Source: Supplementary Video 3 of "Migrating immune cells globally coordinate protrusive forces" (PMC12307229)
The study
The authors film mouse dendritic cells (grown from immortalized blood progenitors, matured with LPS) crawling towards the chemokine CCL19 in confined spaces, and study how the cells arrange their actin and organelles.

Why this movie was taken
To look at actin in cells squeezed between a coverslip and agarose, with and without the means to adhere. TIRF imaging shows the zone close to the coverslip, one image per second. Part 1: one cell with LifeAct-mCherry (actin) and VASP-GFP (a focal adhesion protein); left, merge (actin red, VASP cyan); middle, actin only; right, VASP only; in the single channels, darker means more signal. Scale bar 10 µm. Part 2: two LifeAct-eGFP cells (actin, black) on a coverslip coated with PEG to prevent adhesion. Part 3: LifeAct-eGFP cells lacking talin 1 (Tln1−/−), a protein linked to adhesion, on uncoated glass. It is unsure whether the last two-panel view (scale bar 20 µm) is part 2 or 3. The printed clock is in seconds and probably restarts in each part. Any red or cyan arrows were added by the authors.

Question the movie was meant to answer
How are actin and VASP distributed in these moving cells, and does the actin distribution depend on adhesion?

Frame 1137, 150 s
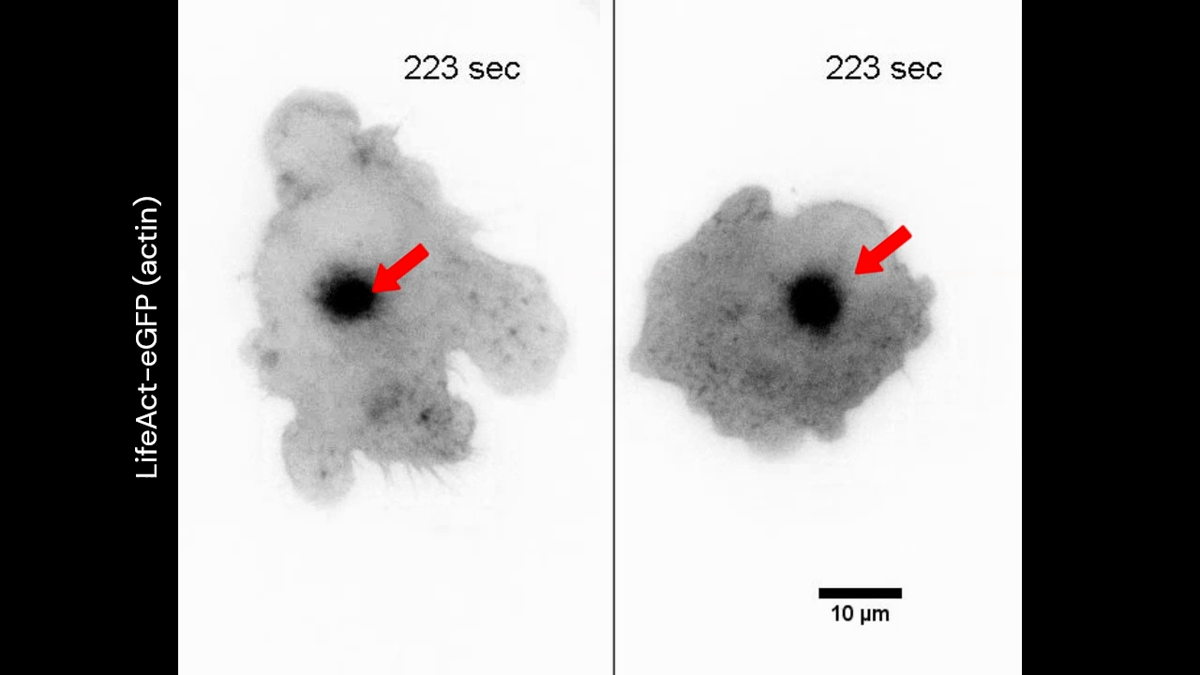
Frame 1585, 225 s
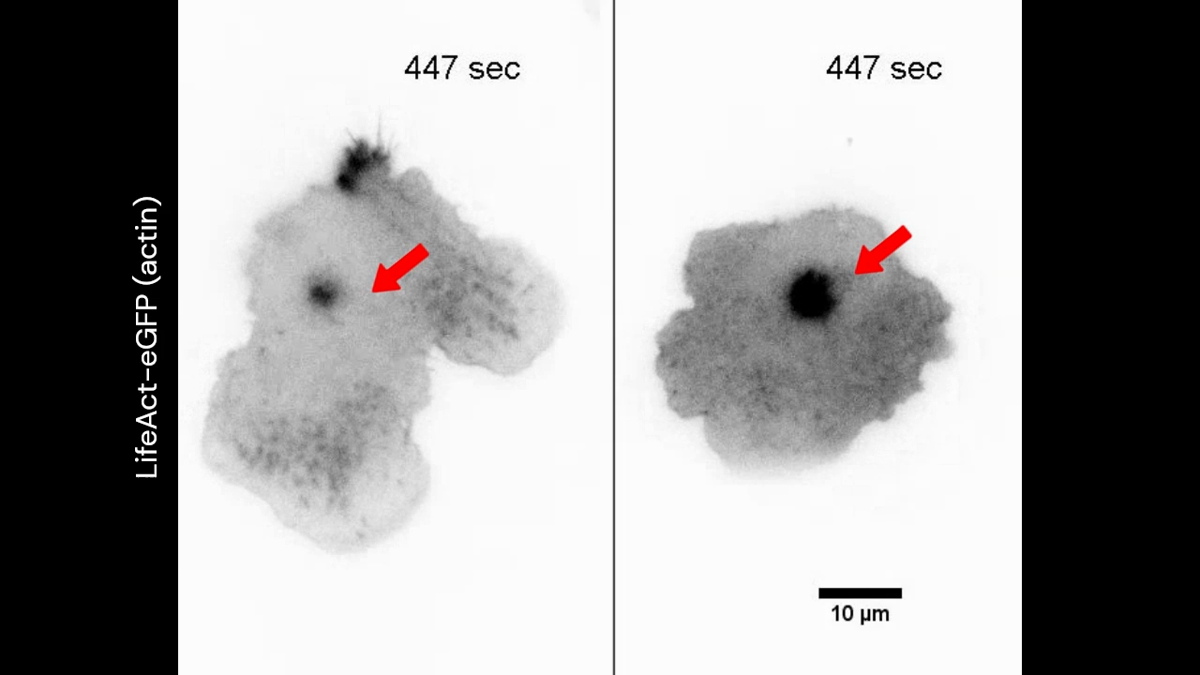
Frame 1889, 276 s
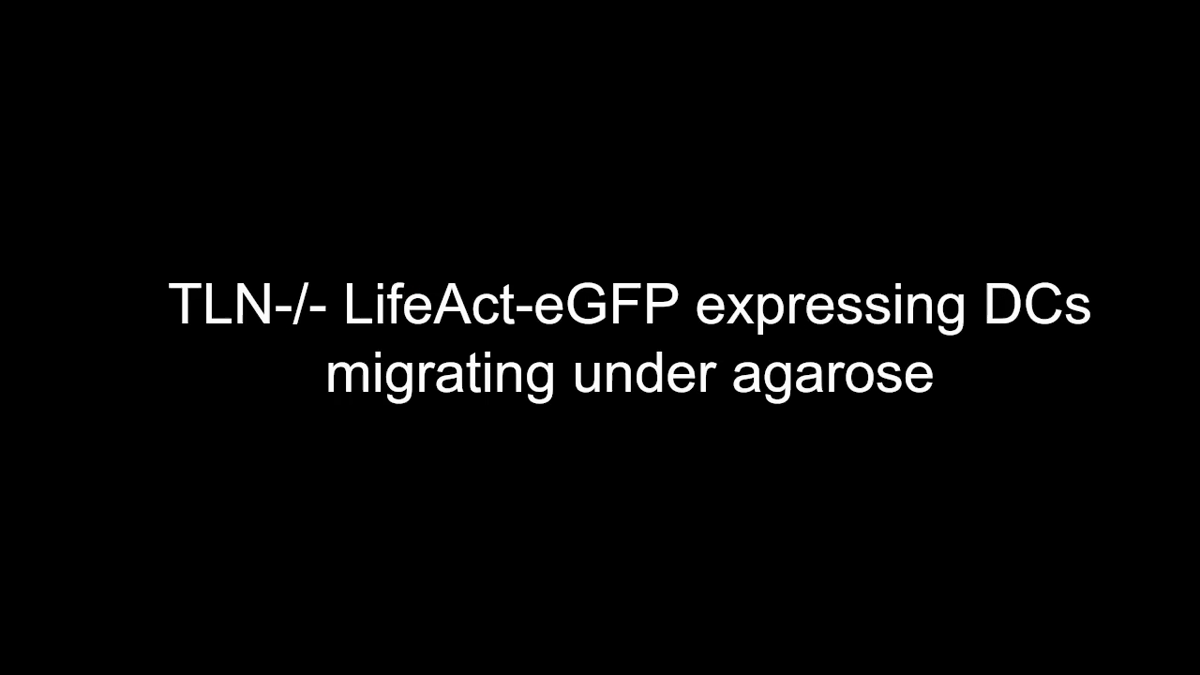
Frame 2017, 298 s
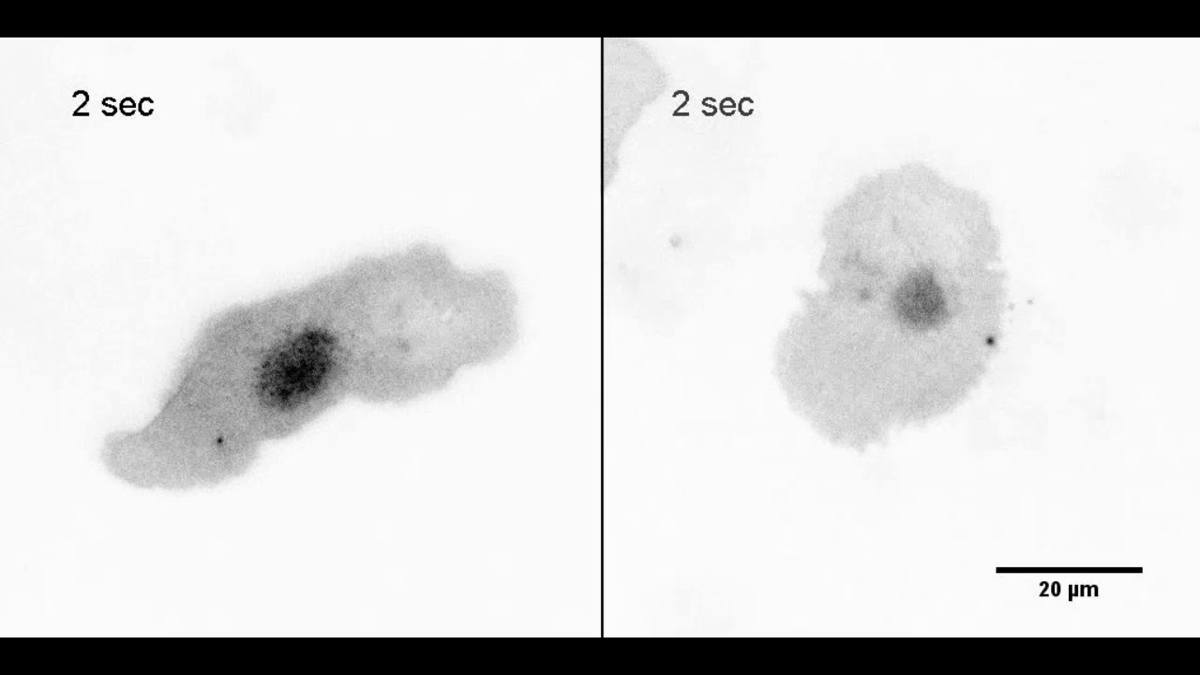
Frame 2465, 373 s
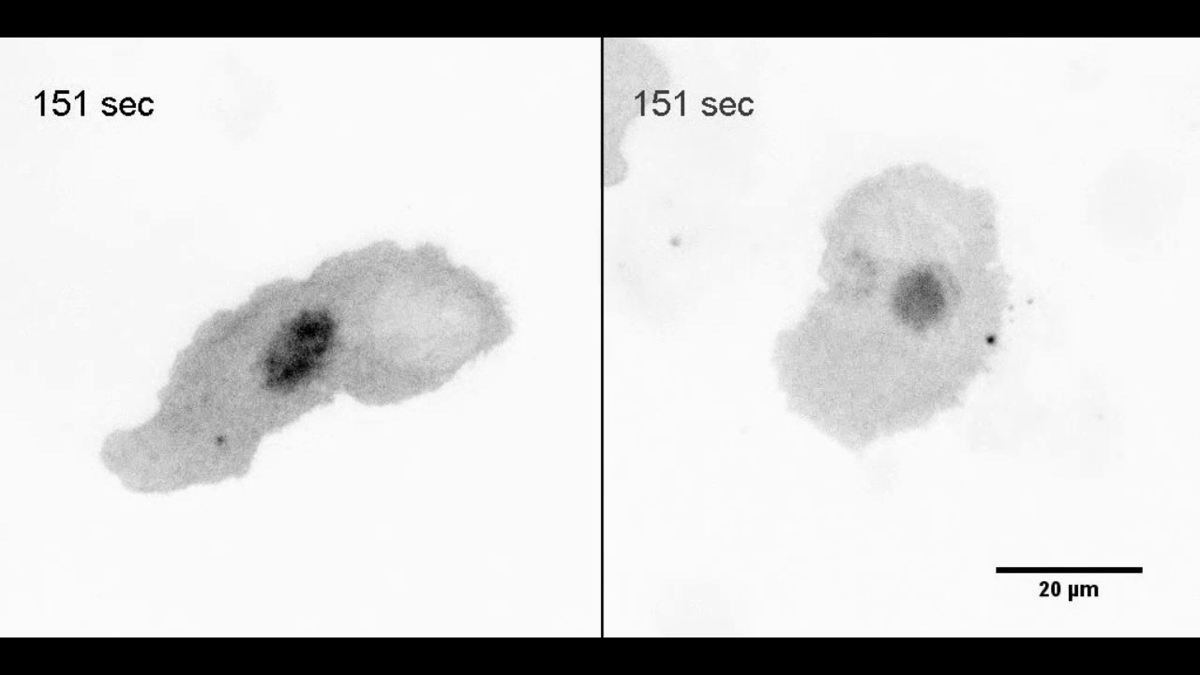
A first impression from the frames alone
The central actin pool survives two independent ways of reducing adhesion. Seen: all four cells keep a compact LifeAct pool for about ten minutes, although one PEG pool becomes very small for a time. Inference: neither ligand on the glass nor talin 1-dependent grip is needed to form or keep it, so confinement or internal polarity may trigger it. Few cells are shown and loss of adhesion was not verified.

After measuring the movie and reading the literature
Central actin clump persists without firm adhesion
Four of four squeezed dendritic cells, two on a non-stick surface and two lacking the adhesion protein talin 1, keep a dense clump of actin at their centre for about ten minutes, which is just what the authors made this movie to show.

Dendritic cells squeezed under agarose build a dense actin clump near the cell centre. The first reader saw that the clump is still there when grip is weakened in two ways, a PEG coating or loss of talin 1, and inferred that adhesion is not needed.

What this movie cannot test comes first. No adhesion marker was imaged in the PEG or knockout cells, the two treatments were never combined, and each pool is already present when its view starts. It shows maintenance in 4 of 4 cells, and formation in none.

Within those limits the observation holds. A title card settles the doubt about the last view: it is talin 1-deficient. The pool was tracked in every sampled frame of all four cells, at a median 1.7 to 2.4 times its surround. One PEG pool swells to about 84 µm2, shrinks to 17 µm2 near 460 s and partly regrows; the rest of that cell hardly dims, so this is not bleaching. The other PEG pool is saturated on display.

Some measurements cut against a clean reading. The cells barely advance: about 4 µm on PEG and 1 µm without talin 1 in ten minutes, which fits slipping but does not prove zero adhesion. In the single adherent VASP cell there is no plaque beneath the pool, but a diffuse VASP excess, 1.34 times the surround, and puncta no sparser than in the lamellipodium. The paper calls VASP absent there; thickness or bleed-through could explain the haze. The paper's trade-off between pool and cell area did not appear consistently in these four cells.

Confinement and DOCK8 as causes rest on the paper's adhesion-competent cells. None of ten cells at 8 µm height has a pool, and about 80% of fourteen at 3 µm do. The pool is nearly absent in 171 Dock8-/- cells and returns with DOCK8-GFP. The example videos agree by eye, and GFP-actin shows the pool too, so it is not a LifeAct artefact. Neither cause was tested on PEG or without talin 1.

None of this is new. The video's caption is titled 'Adhesions are not required for the formation of the central actin pool in DCs'. The text draws the same conclusion, and the review file shows that a reviewer prompted the work. In 2016, actin was already seen around the dendritic cell nucleus in PEG-coated constrictions, and adhesion complexes were ruled out by the same logic. Verdict: real, and the declared point of the movie.

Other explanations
1. Residual talin-independent or nonspecific adhesion sustains the pool: about 10%. Shown: no adhesion marker in the 4 cells; in the one adherent VASP cell (n = 1) the VASP-GFP haze over the pool is 1.34 +/- 0.04 x its surround (SD over frames) and 1.21 x the lamellipodium, correlating with actin at r = 0.27-0.69, which goes against 'VASP absent'. Against: no plaque; puncta 30 in 17133 px over the pool and 158 in 109740 px in the lamellipodium (0.0018 and 0.0014 per px, so not fewer than in the lamellipodium), with streaks at the cell sides. Bleed-through, thickness or closeness to the glass could give the haze (inferred). PEG cells push out lobes yet barely advance, and the authors call them slipping.
2. A podosome cluster: about 5%. For: the Tln1-/- left pool is granular. Against: similar grain in the authors' phalloidin images; they report no myosin light chain at the pool and no effect of para-nitroblebbistatin on it, on PEG. No podosome ring marker was imaged.
3. A TIRF, thickness, LifeAct or display artefact: about 3%. For: PEG right is saturated. Against: phalloidin and GFP-actin show the pool, and Dock8-/- LifeAct cells show no distinct pool.
Other or mixed: about 2%.

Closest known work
PMC12307229 (source; opened): same finding, cells and conclusion; nothing is left as new except that persistence is now measured in 4 cells. Nearest independent paper: PMC4796365 (Nat Commun 2016; opened): dendritic cells in PLL-PEG-coated constrictions still accumulate actin around the nucleus, 'ruling out the involvement of adhesion complexes'; same cell type and passivation logic, but perinuclear actin in constrictions, not a pool under agarose, and the passages read mention no talin loss. PMC12889812 (2026 preprint; opened in part): zebrafish neutrophils form a confinement-induced Cdc42/WASP central actin network that integrin alphaE does not regulate; different cell and tissue. PMC8719638 (search listing only): neutrophil WASP at substrate-induced membrane deformation; no talin or PEG test seen in its abstract opening.

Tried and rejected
Does pool content trade off with cell area, as the paper reports in its Fig. 4i? r = -0.48, 0.26, 0.64, -0.64 in the 4 cells: signs disagree, two lie inside the circular-shift null and the two Tln1-/- values lie outside it in opposite directions, over area ranges of only 3-4%; no claim, and no support for the paper's trend in these cells. Is the waning PEG pool bleaching? Rejected. Are there VASP plaques under the pool? None found, but puncta are not depleted there. Videos 9 and 13 as DOCK8-null actin controls: not usable; Video 12 served instead, judged by eye, not measured.

